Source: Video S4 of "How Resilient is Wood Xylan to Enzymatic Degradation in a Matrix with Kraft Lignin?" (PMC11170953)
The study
The authors build thin model films of plant cell wall polymers, a cellulose base layer with birchwood xylan and/or pine kraft lignin spin-coated on top, and treat them with an endoxylanase (GH11, from Neocallimastix patriciarum). No cells are present.

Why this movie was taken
It is one of a series with different xylan:lignin ratios; this one should be the 1:1 blend on cellulose. High-speed atomic force microscopy in tapping mode, in sodium phosphate buffer (pH 6). Single panel about 1 × 1 µm, axes in nm. Colour is surface height, not a chemical label: black 0 nm to white 80 nm. Printed clock 0 to 1718 s, about 12 s per frame. Xylanase is added during scanning; the label "+Xylanase" refers to this. The black margins contain no image data; their position differs between first and last frames, probably from drift correction (not stated). The scanning tip can itself distort soft material, causing horizontal streaks.

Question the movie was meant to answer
Does the surface morphology of the blend film change when xylanase is added, and if so, how and when?

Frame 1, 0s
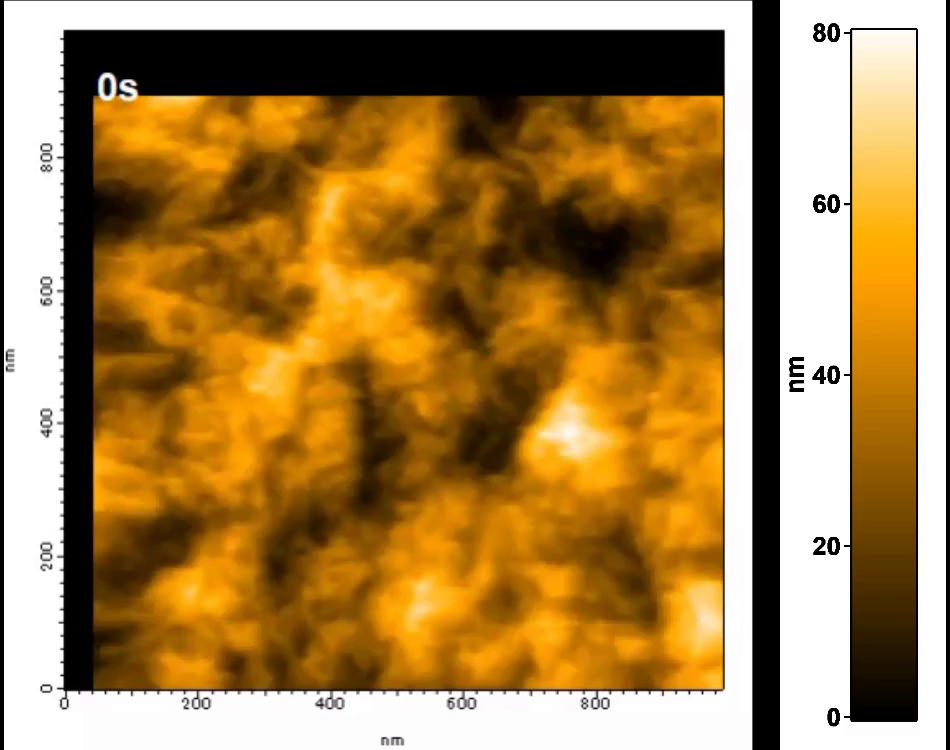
The film is a cell-free imitation of pulped wood: a cellulose base carrying birchwood xylan and pine kraft lignin, probably at 1:1, swollen in pH 6 buffer. In wood, xylan coats cellulose microfibrils and links them to lignin; here the polymers are only blended, and kraft lignin is already chemically altered by pulping. GH11 endoxylanases are compact enzymes that bind a xylan chain in a cleft and hydrolyse internal β-1,4 bonds between xylose units, releasing short, soluble oligosaccharides. They do not cut lignin or cellulose. The experiment therefore asks whether xylan in the blend stays reachable, or whether lignin shields it or captures the enzyme unproductively. Lost xylan could lower or open the surface, while loosened material could also swell or rearrange.

No enzyme label is shown yet, so this is the starting state. The hydrated blend forms a rough, continuous layer of merged mounds, mostly about 30–50 nm high, with a few peaks approaching 80 nm and pits near the bottom of the scale. The tall mounds are probably polymer aggregates, but height cannot say whether they are xylan, lignin or both, nor whether the pits reach cellulose. A single frame also cannot show whether the film is stable under the tip.

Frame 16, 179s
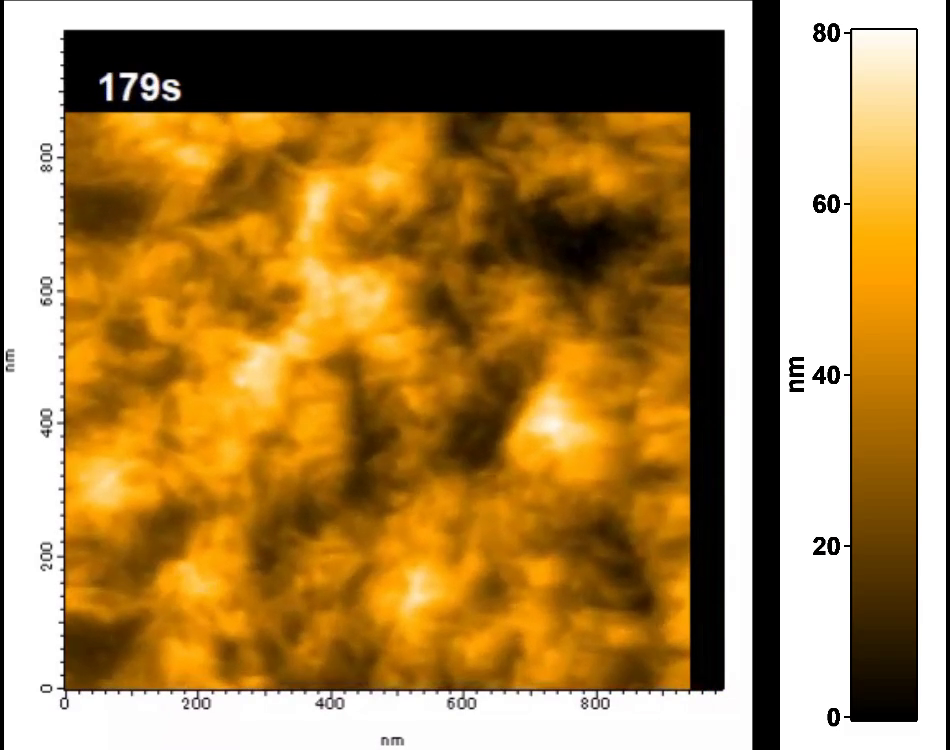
The blend holds its shape in buffer over these three minutes, with no enzyme label yet, so this stretch serves as the baseline. The branched ridge, the tallest peak and the deep pits beside them keep their outlines and spacing, and no pit widens and no mound disappears in place. Mounds lost or gained at the field's edges were carried out of or into view by drift. The ridge reads several nanometres higher than at the start, mostly within the first 24 s, while the tallest peak barely changes; image levelling as the field shifted, or early settling of the scan, explains this more simply than local swelling.

Xylan and lignin are therefore probably held together well enough, by chain entanglement, hydrogen bonding and hydrophobic contacts, to resist both dissolution and repeated tapping at this scale. Loss of a few dispersed chains would go undetected. This answers the first note's open question: tip damage is not obvious here, so a later sustained change would be easier to attribute to xylanase.

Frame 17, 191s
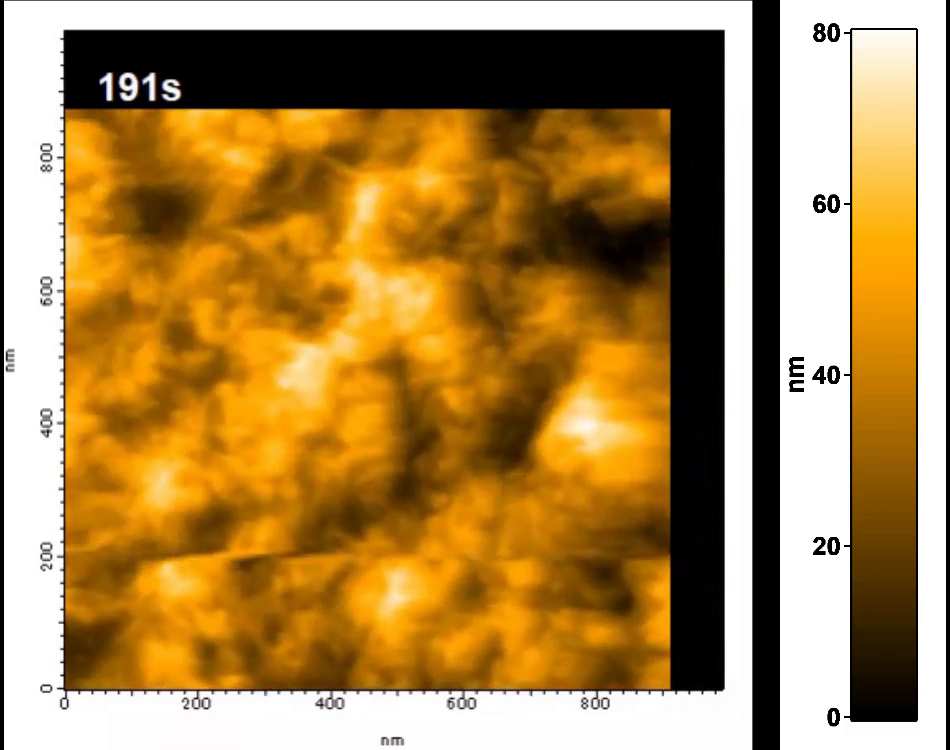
The xylan-lignin blend keeps its structure across this scan, with no sign of hydrolysis. The branched ridge, the tallest peak and the deep pits keep their shapes and approximate heights. A seam about 200 nm from the lower edge divides the image: above it the structures have moved sideways by roughly 50-90 nm, while below it they have moved about 30 nm the opposite way. Mounds on both sides remain recognisable, so the seam is a sudden slip between sample and tip partway through the scan, not a crack or a strip of polymer removed by enzyme.

Pipetting xylanase into the buffer could give such a jolt, but no enzyme label is shown yet, so that is a guess. If enzyme has just arrived, it would still have to mix, reach the film and find accessible xylan, and scattered early cuts would leave entangled chains in place. The film withstood the disturbance without visible loss, which extends the stable baseline.

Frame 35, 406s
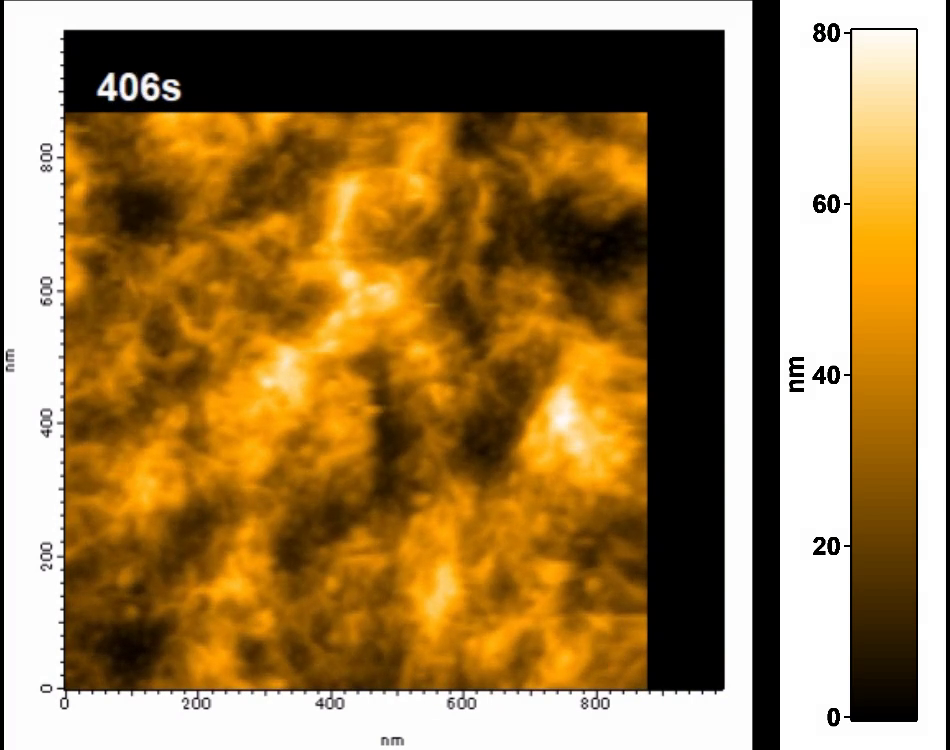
The blend loses material slowly at scattered spots while no enzyme label is shown, so this is most simply wear or resettling of loosely held polymer under the tip, not hydrolysis. After a strong disturbance at 227 s, the film is back by 239 s with the same ridge, peak and pits, so the loss of relief was a tracking failure, not dissolution. The lower structures rejoin the rest without a seam, supporting the earlier reading of a slip.

Between 239 and 358 s about 3% of the surface sinks by more than 8 nm relative to its surroundings and almost none rises, against about 0.1% over an equal stretch of the buffer baseline. Fine strands also stand out more. A sharper tip reaching deeper between strands would likewise lower the surface one-sidedly, so erosion is likely but not proven.

Between 358 and 394 s the ridge thins and pits deepen mainly because one whole side of the field reads lower while local relief barely changes: a levelling shift, not polymer loss. Poorly entangled chains or small aggregates are the probable material lost; height cannot say whether they are xylan or lignin.

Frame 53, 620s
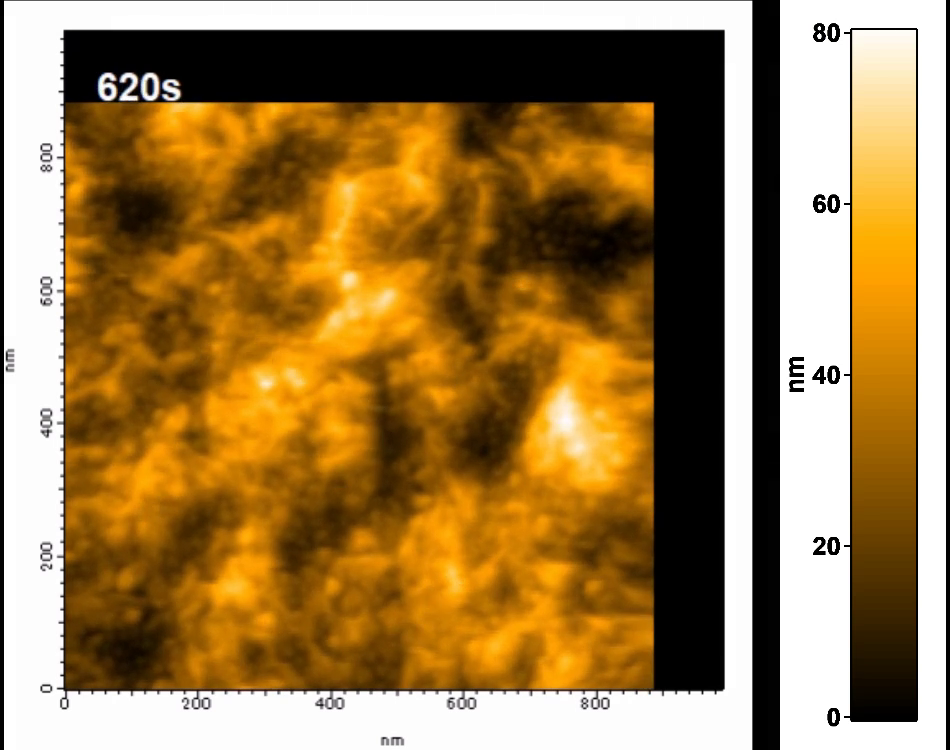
The blend keeps losing relief slowly and selectively, as if some raised domains are softer or more weakly held than others. The mound at the lower end of the branched ridge shrinks from one broad cap to two small points, the ridge narrows to a thin crest with isolated knobs, and the mound below the central pits loses most of its cap, about 15 nm relative to its surroundings. The tallest peak keeps its outline and its height relative to the rest, and the pits neither widen nor clearly deepen, so this is trimming of particular mounds rather than general dissolution or a uniform height offset. About 2% of the surface sinks by more than 8 nm in each two minutes, somewhat less than before.

With still no "+Xylanase" label, tapping that wears weakly bound, water-swollen material, or slow rearrangement of the polymer, is the likeliest cause. Loosely packed xylan-rich caps would fit, with the resistant peak perhaps a denser aggregate, but height does not identify either. Simple tip wear should also have affected the tallest peak unless that aggregate is stiffer.

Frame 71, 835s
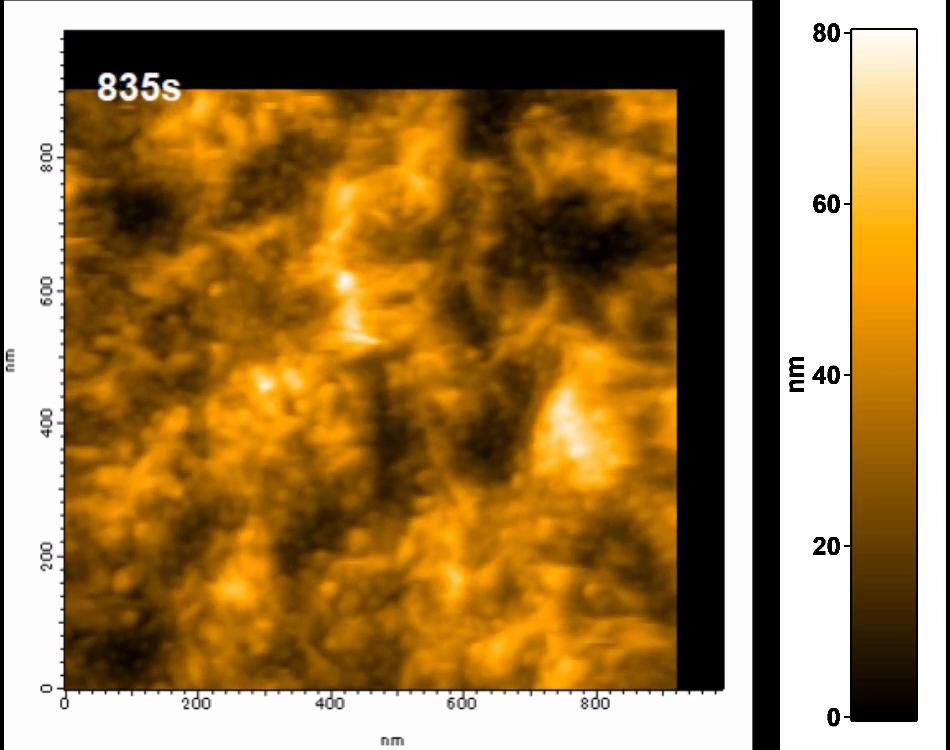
One aggregate in the blend gives way while most of the film holds, pointing to a weak spot rather than general xylan digestion. At the lower end of the branched ridge, a small raised lip appears at the foot of the broad mound by about 700 s and persists. Then, between 799 and 835 s, the mound's side facing the central pits drops by very roughly 10–20 nm, leaving a narrow, tall crest ending in a sideways spur.

The spur and the streaks over the lowered area run along the scan lines, so the tip probably pushed or pulled loosely anchored polymer aside. The crest may be displaced material, so lower height here need not mean dissolved xylan. Xylanase could have cut chains tethering the mound, but there is still no "+Xylanase" label, and a weakly bound swollen aggregate could fail without it.

The twin points, tallest peak and deep pits largely persist, so the progressive trimming I described earlier has not clearly continued across the film.

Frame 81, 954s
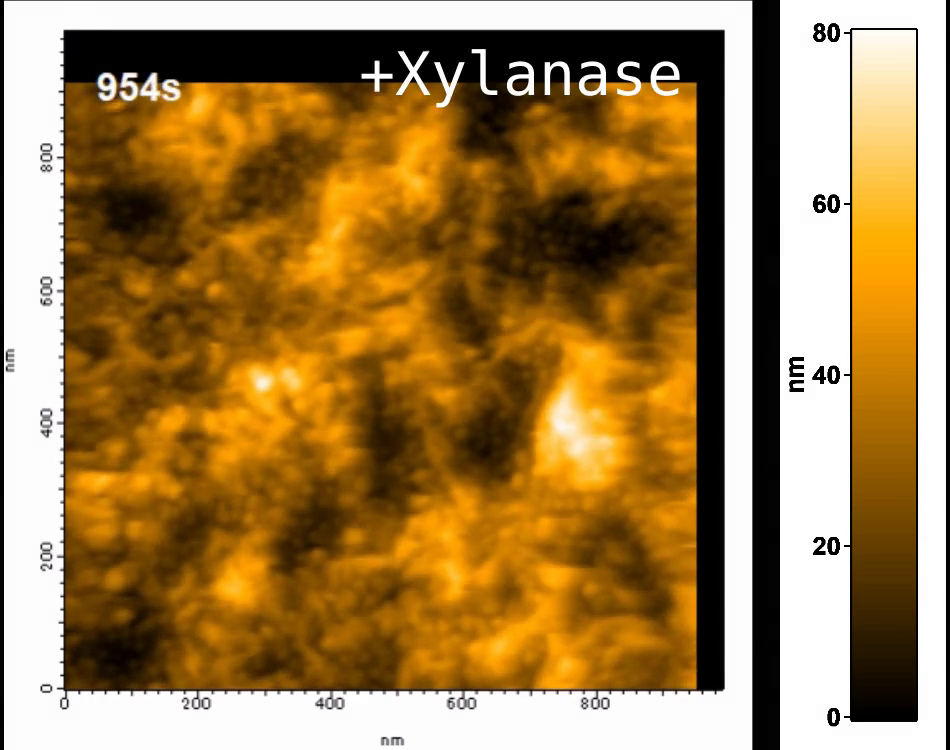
The blend loses two weak mounds by the time xylanase is marked as present, so these failures most likely need no enzyme. The narrow crest left at the lower end of the branched ridge still stands at 859 s. By 871 s it has collapsed to a streak along the scan direction, and by 895 s the streak is gone and the site lies roughly 20–25 nm lower. Loss within one or two scans, ending in a streak, suggests the tip swept away swollen, poorly anchored polymer rather than hydrolysis thinning it. Whether the fragment was xylan, lignin or both cannot be told.

A smaller mound on the far side of the branched ridge from the tallest peak then sinks by about 20 nm between roughly 931 and 954 s, with short streaks beside it. Elsewhere the film holds steady: when "+Xylanase" first appears at 954 s the tallest peak, twin points and deep pits look much as before. Enzyme may only now be reaching the film. The baseline itself therefore includes slow wear and sudden detachment, against which any enzymatic effect must be judged.

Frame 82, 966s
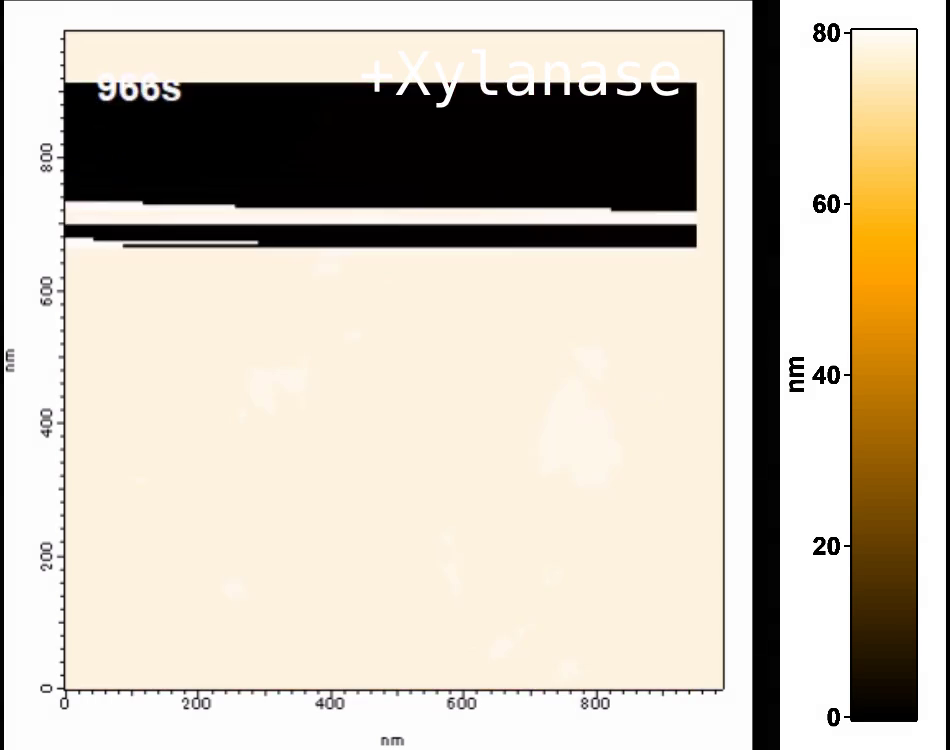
The xylan-lignin film has probably not changed here; what fails is the tip's tracking, most likely because adding xylanase disturbed the liquid or the cantilever. Across roughly the upper third of the scanned area, the height jumps off scale in flat bands with abrupt edges along the scan lines. Polymer cannot dissolve or swell in that pattern, and those extreme values also shift and flatten the height scale elsewhere. In the rest of the field, the tallest peak, the twin points and the top of the mound at the ridge's lower end still show faintly in their previous places, so the film there neither slipped sideways nor lost its major aggregates.

The timing fits enzyme delivery just after the label appeared, but the similar failure at 227 s came without a label, so a jolt alone does not prove injection. Heights in this scan cannot be used to judge hydrolysis; the test is whether the same landmarks return and then erode faster than the pre-enzyme wear.

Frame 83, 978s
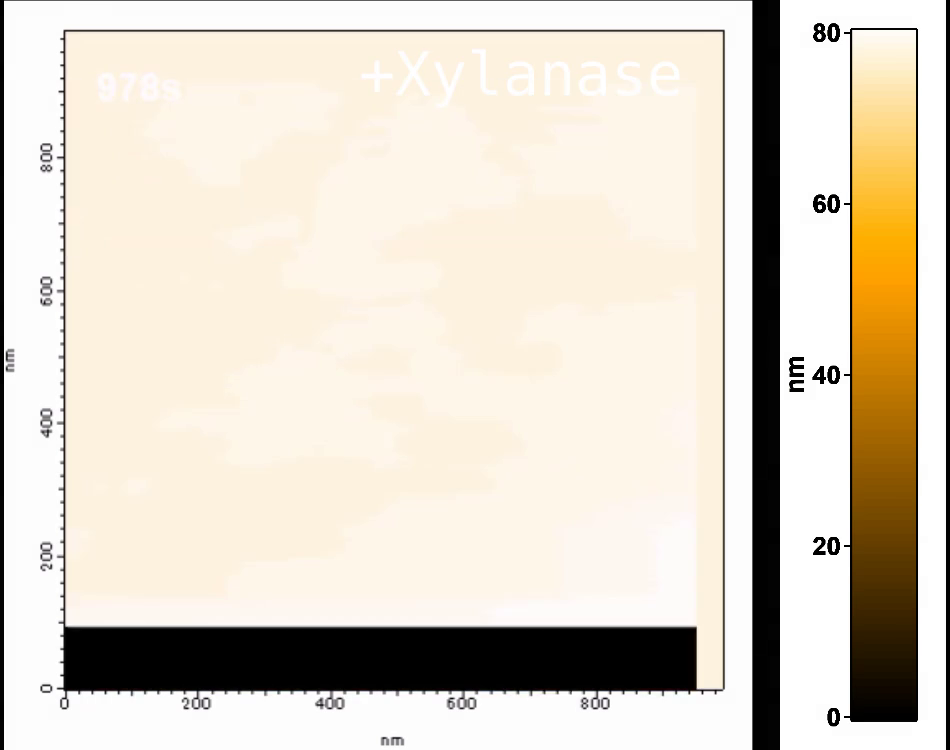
The xylan-lignin film is regaining contact with the tip after the disturbance, but nothing here can be read as xylan digestion. Tracking is now lost only in a band along the lower edge, and broad raised patches show through above it, so the film is being sensed again. The patches are smeared along the scan lines, and neither the tallest peak nor the twin points can be identified among them, which could reflect poor tracking or a sideways slip as well as real loss.

If each scan runs upward, this band continues the failure that ended the previous scan, making one jolt of about 5–6 s. The extra height just above the band, fading upward, would then be the cantilever settling, probably after enzyme injection. In that case the landmarks I used at 966 s were recorded before the jolt and do not show that the film survived it. Xylanase may be mixing toward exposed chains, but that is unseen.

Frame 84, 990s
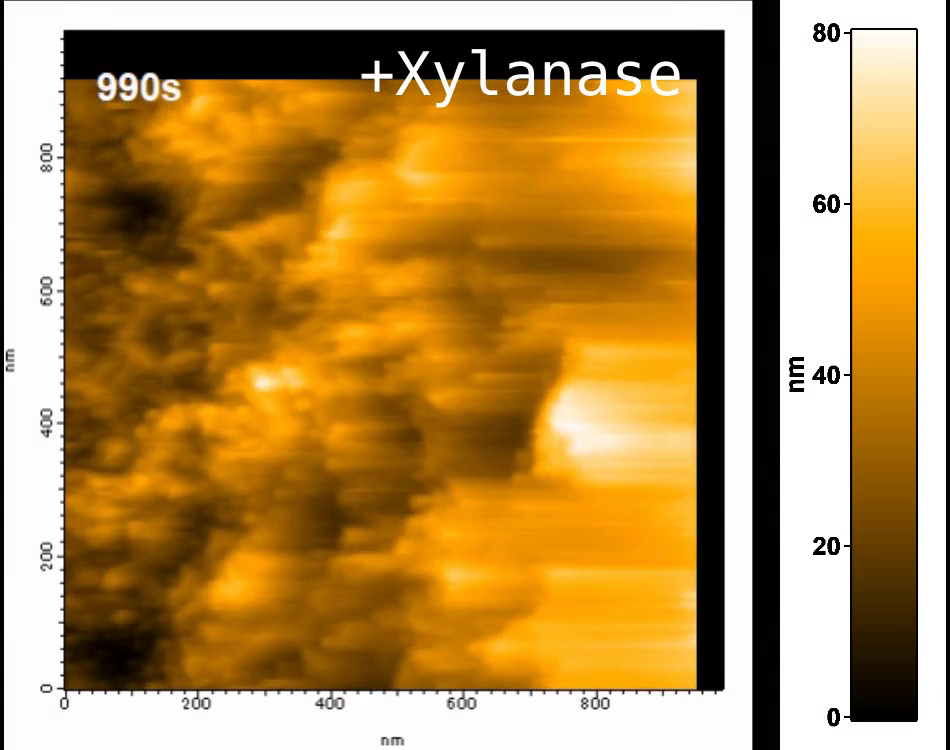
The xylan-lignin film is still a continuous, rough layer about 36 s after the label appeared, so adding xylanase did not rapidly dissolve or strip it. Fine strands and mounds are resolved again on the low side of the field, between deep pits, and they lie where they lay before the disturbance. The pair of points, the block and the large hollow beside it are likewise in their old places, so these are the twin points and the tallest peak already known, and the film has not slipped. The broad layout also matches the faint patches at 978 s, so those patches were mostly real surface compressed by the height scale.

The high side rises from steep edges and trails flat along the scan lines, as when a tip fails to follow the surface down, so its height and breadth are probably exaggerated, and loss or swelling cannot be judged there. Xylanase may already be cutting exposed chains, but where the surface is well tracked nothing is yet missing.

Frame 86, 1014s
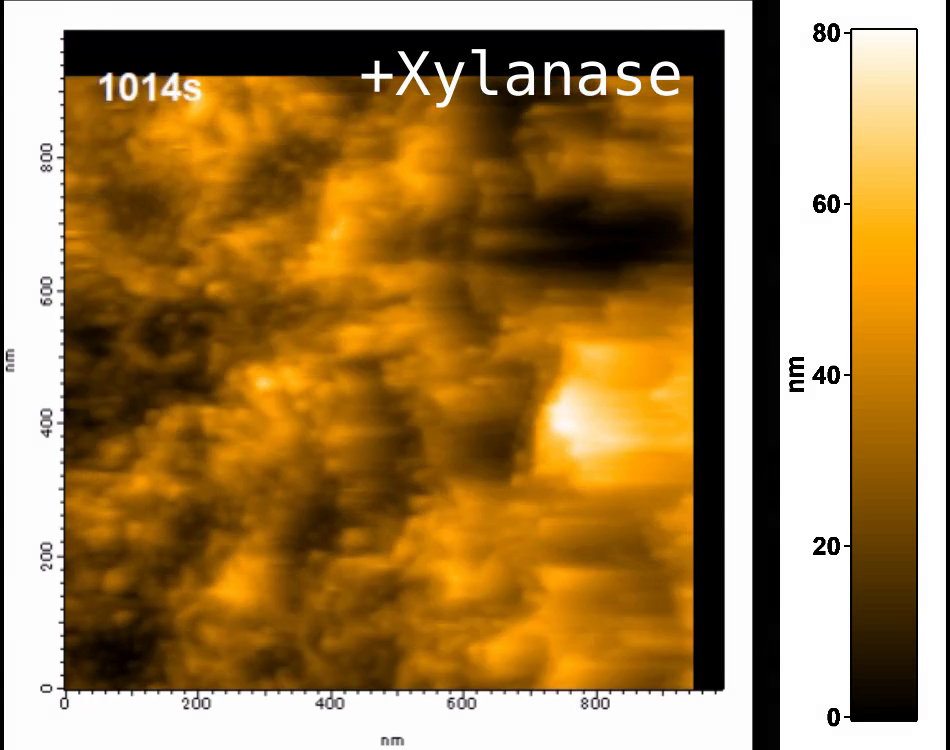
The xylan-lignin film keeps its architecture, so xylanase still produces no detectable stripping or collapse about a minute after its label appeared. By 1002 s most of the film is sharply resolved and, outside a smeared strip along the lower edge, matches the scan made as the label appeared: almost no mound is lost, and the tallest block and the deep hollow beyond it are as before. At 1014 s the block and hollow are smeared along the scan lines again, but both stay in place, as do the paired points and the main ridge. The broadening is therefore mostly poor tip tracking, not swelling, and the hollow, present since the start, did not open through digestion.

The pit on the opposite side, level with the hollow, reads shallower, while ground level with the broadened block reads lower. Line-by-line height levelling explains both better than filling or erosion. Scattered xylan cuts, or enzyme adsorbing to lignin, could be occurring without changing relief; the clearer 1002 s scan is the better post-addition reference.

